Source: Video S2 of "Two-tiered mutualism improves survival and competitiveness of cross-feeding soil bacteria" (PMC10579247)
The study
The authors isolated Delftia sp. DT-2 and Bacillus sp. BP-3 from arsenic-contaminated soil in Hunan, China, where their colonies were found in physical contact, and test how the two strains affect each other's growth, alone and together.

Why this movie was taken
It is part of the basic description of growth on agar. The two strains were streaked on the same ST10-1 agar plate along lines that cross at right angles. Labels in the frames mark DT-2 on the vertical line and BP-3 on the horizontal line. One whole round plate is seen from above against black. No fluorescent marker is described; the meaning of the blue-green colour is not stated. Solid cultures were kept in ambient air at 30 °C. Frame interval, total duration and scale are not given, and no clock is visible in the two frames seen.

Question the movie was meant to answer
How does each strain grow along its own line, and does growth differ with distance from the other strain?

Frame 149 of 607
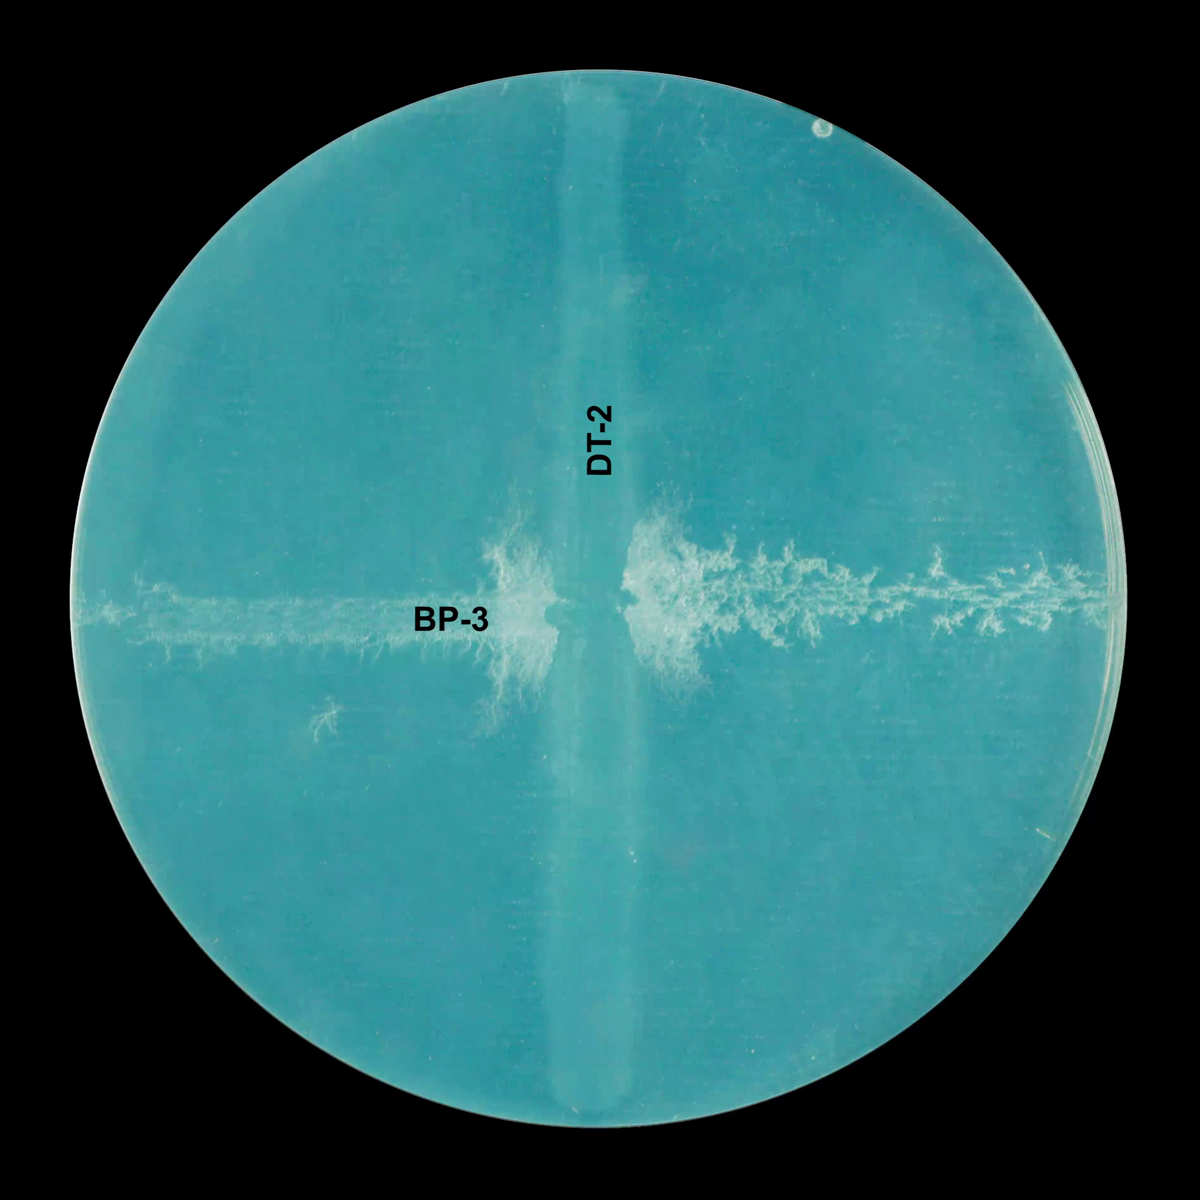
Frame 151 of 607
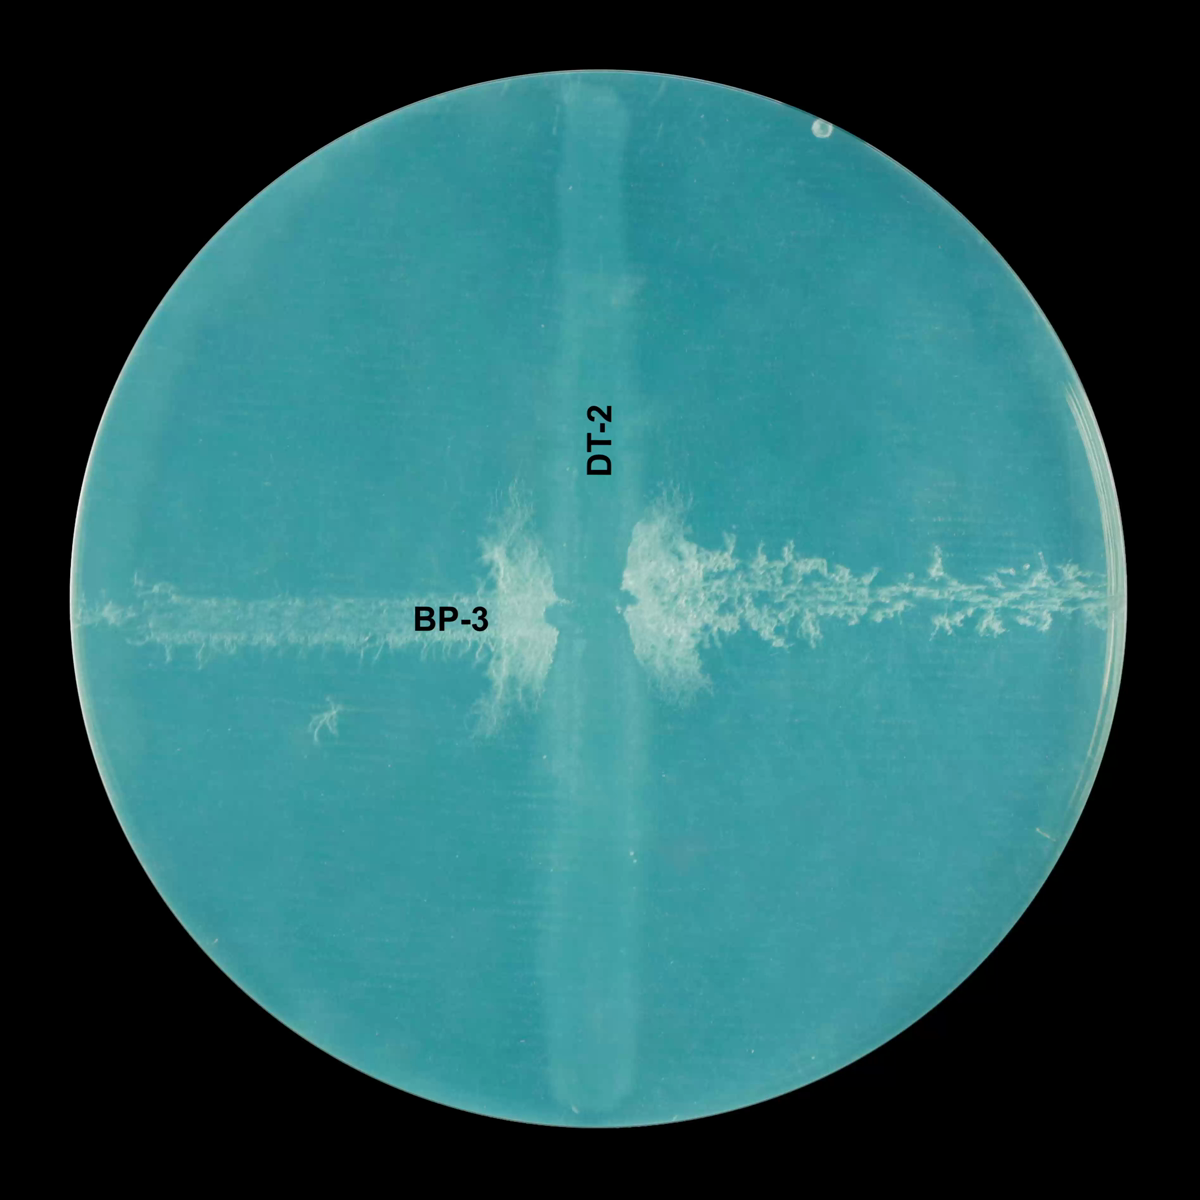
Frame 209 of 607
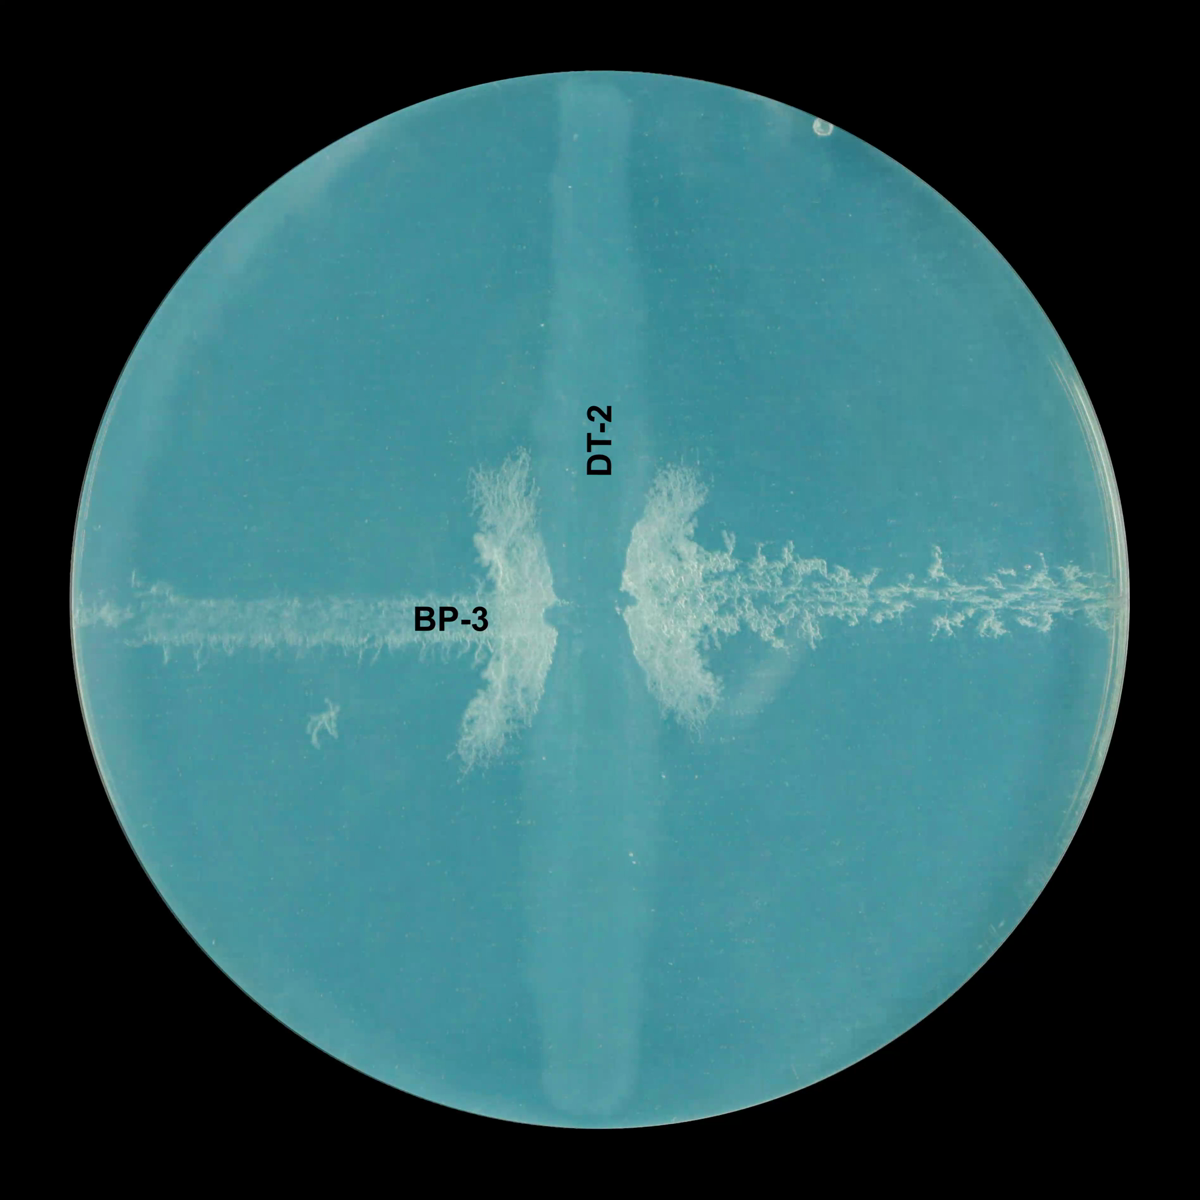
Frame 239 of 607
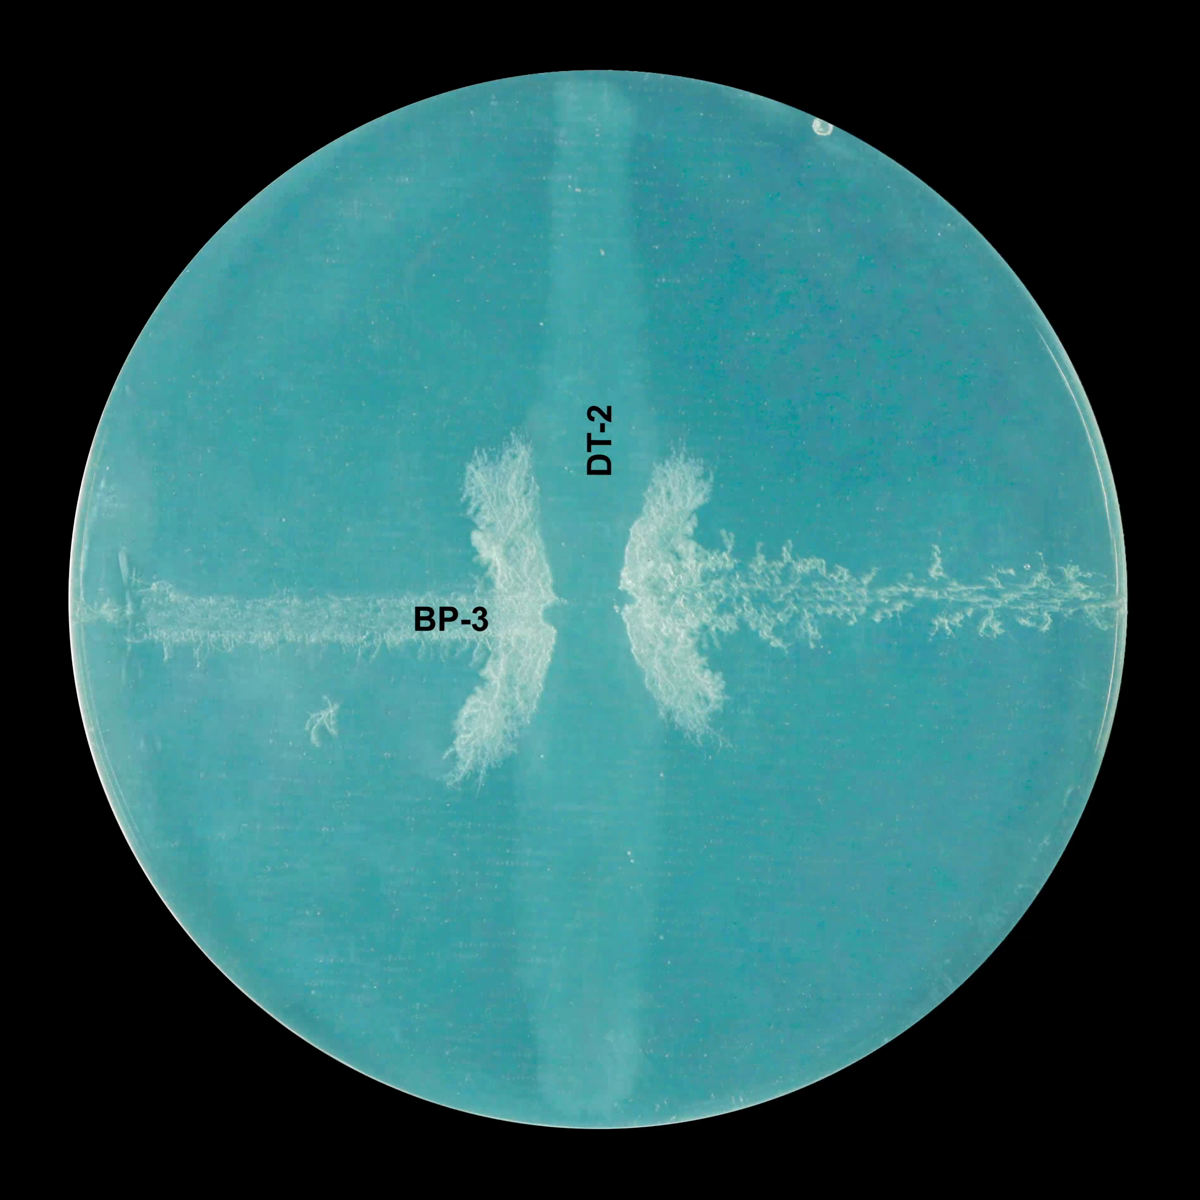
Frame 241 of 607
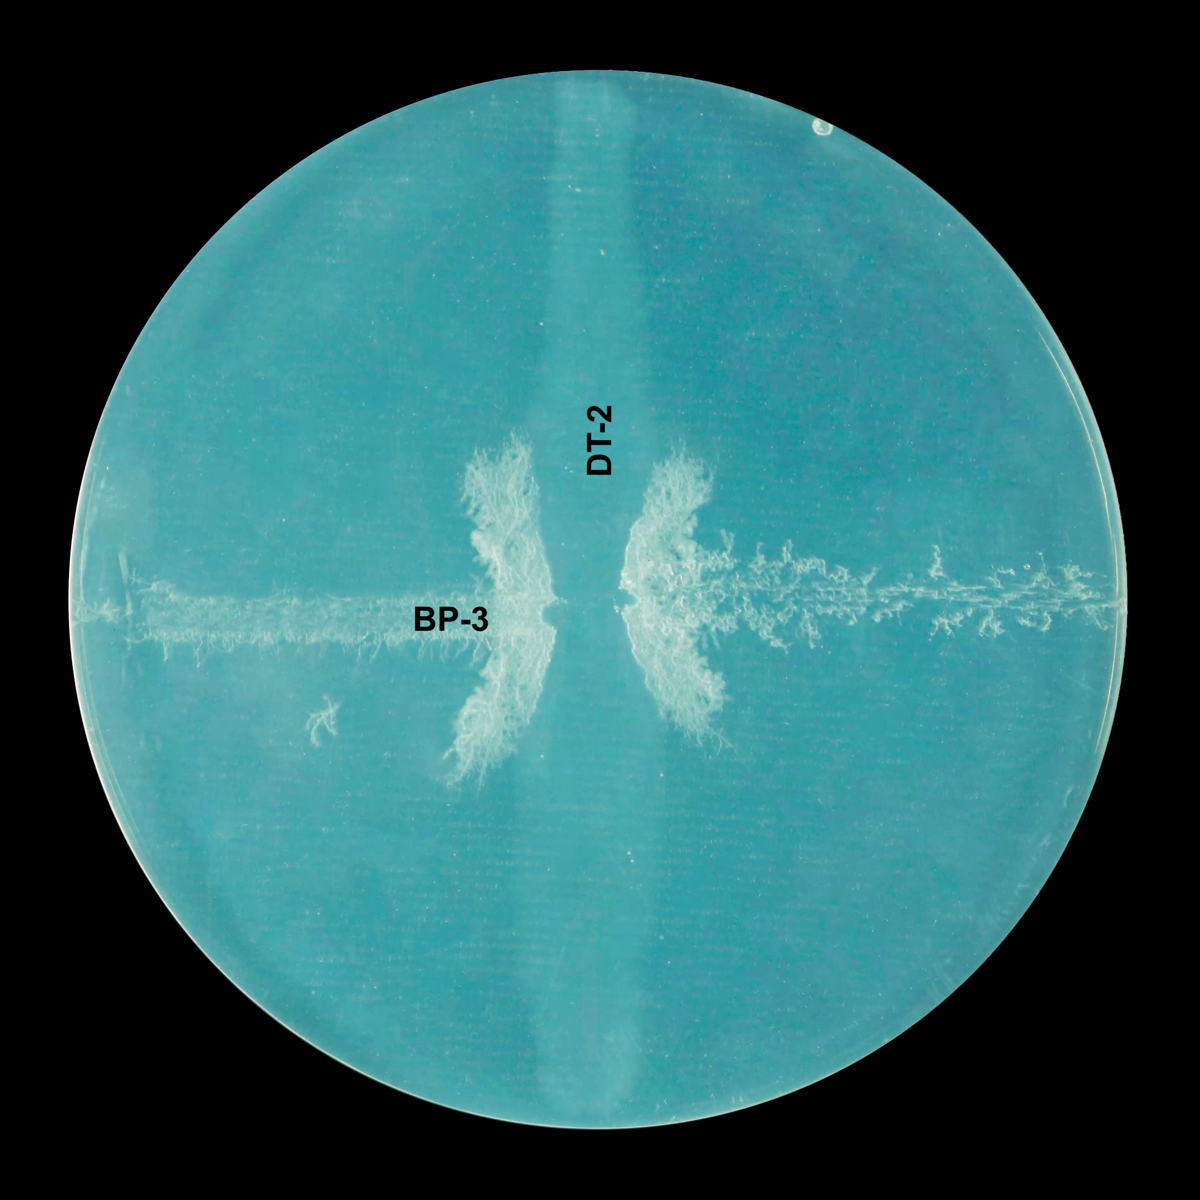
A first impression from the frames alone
BP-3 abandons its own line and grows along the flanks of DT-2. Seen: after an initial tuft stage, BP-3 next to DT-2 turns through a right angle. It builds four wings that follow DT-2 to the rim, while distal BP-3 holds its outline for most of the movie. The two arms differ in texture and density but respond alike. Established: diffusible products and nutrient depletion act most strongly nearby on agar. Inference: DT-2 supplies something BP-3 lacks, removes an inhibitor, or changes surface wetness beside its band. Equal access to open agar does not explain the choice of direction.

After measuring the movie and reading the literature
Soil bacterium spreads mainly beside its acid-removing partner
On a cross-streaked plate, the Bacillus barely widens along its own line for most of the movie but grows along both sides of the Delftia line to the plate edge, very probably because Delftia's secreted products and acid removal let it keep growing, as the source paper already reports.

Tests that would separate chemistry from surface guidance on this plate (a blank, wetted or killed line, a membrane, local pH) are missing from the material and cannot be run here. What follows is limited by that.

Two soil bacteria were streaked as a cross, Delftia DT-2 vertically and Bacillus BP-3 horizontally. The first reader saw BP-3 build four wings along DT-2 while its own arms stayed put. That is correct in 4 of 4 wings on this one plate. The movie is a chain of still photographs joined by dissolves, so I measured only stills. Between frames 273 and 483 the wing tips move outward by 143-218 px, while the distal arms change from 49.7 to 49.8 px on the left and 37.2 to 42.3 px on the right. Wings stay narrow near the crossing and flare outward to over 200 px.

Some measurements go against the strong wording. The right distal arm grows slowly before frame 483 (14-30% depending on threshold), the left arm is too faint for the higher threshold, and from frame 513 both arms and the isolated colony regrow. BP-3 therefore does not abandon its line; its spread there is delayed and weak.

Video S1, with spots instead of lines, repeats it: 3 of 3 BP-3 spots expand first on the DT-2 side (1737-3151 px bright area against 0 on the far side at frame 243), then around DT-2. The far side grows late, clearly in 2 of 3. Fig. 1A shows wings on the crossed plate and none on the parallel plate.

The best explanation is the authors' own. BP-3 makes pyruvic acid from glucose and arrests itself; DT-2 eats pyruvate and raises pH. DT-2 supernatant in agar makes BP-3 spread without DT-2 cells, and much less so when set to pH 7.0 (Figs 1C, 2B); BP-3 alone is inhibited at acid pH once glucose reaches 1 mM (Fig. 3). This supports a diffusible effect. That acid relief is its main part, and that glucose shapes the flare, remain inference for this plate. Guidance by the DT-2 margin, known in B. mycoides, may contribute but is not needed for spreading.

The paper states the observation in words and figure: BP-3 spread 'along the DT-2 inoculation line, forming a dumbbell shape'. Supplementary pictures could not be opened. Directional growth around partners is also known elsewhere with other cues. The finding is real, well explained and already published; only the time measurements and the late distal regrowth, of unknown cause, are additional.

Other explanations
1) Another DT-2 product (nutrient, surfactant, signal) is the main cause, alone or with pH. For: Fig. 1C does not identify the product; some BP-3 growth remains with pH 7.0 supernatant. Against: pH dependence in Fig. 2B and the reported buffer plates. About 15% as main cause.
2) Surface guidance along the wet or raised DT-2 margin, as B. mycoides filaments follow strained or curved agar. For: sharp inner edge, growth hugs the margin. Against: radial spreading on supernatant agar without a margin (Fig. 1C); spreading beyond the outer DT-2 spots to the rim in Video S1; wings over 200 px wide. The blank or wetted line test is missing. About 4% as main cause.
3) Open agar alone. Against: distal arms have open agar too and lag; parallel control lacks wings. About 1%.
4) Imaging artefact of dissolves or exposure. Against: present in stills, in Fig. 1A and in Video S1. Under 1%.

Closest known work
PMC10579247 (opened, source): same observation and same mechanism; it does not measure wing growth over the movie.
PMC13293705 (opened in passages): Cupriavidus colonies expand toward sphingomonads, induced by sphingosine; same directional growth, other species and cue.
PMC6354810 (opened in passages): Pedobacter wraps around Pseudomonas fluorescens; same geometry, but needs contact and diffusible products did not trigger it.
PMC5207766 (opened in passages): yeast triggers Streptomyces spreading by using glucose, and acid blocks it; similar logic, but high pH alone was not sufficient.
PMC5515258 (opened in passages): B. subtilis engulfs B. simplex; similar ring, antagonistic outcome.
PMC3855686 (opened in passages): B. mycoides guided by strain and curvature; basis of rival 2.
PMC5821984 (abstract opening only): Streptomyces antibiotic stimulates B. subtilis migration.
Left as new: only the numbers over time and the late distal regrowth.

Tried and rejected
Local percentile background failed in filled wings and early frames; replaced by a planar agar background and then by components connected to the crossing, which removed DT-2 band from the SW tip. Frames before 243 under-detect the left arm and are not used for distal thickness. In Video S1, area below the spots includes DT-2 rings late, so toward/away windows close to each spot were used. Red profiles were too faint for a reliable DT-2 margin gap. Searches for Delftia-Bacillus spreading and alkaline-driven Bacillus growth found no closer match.

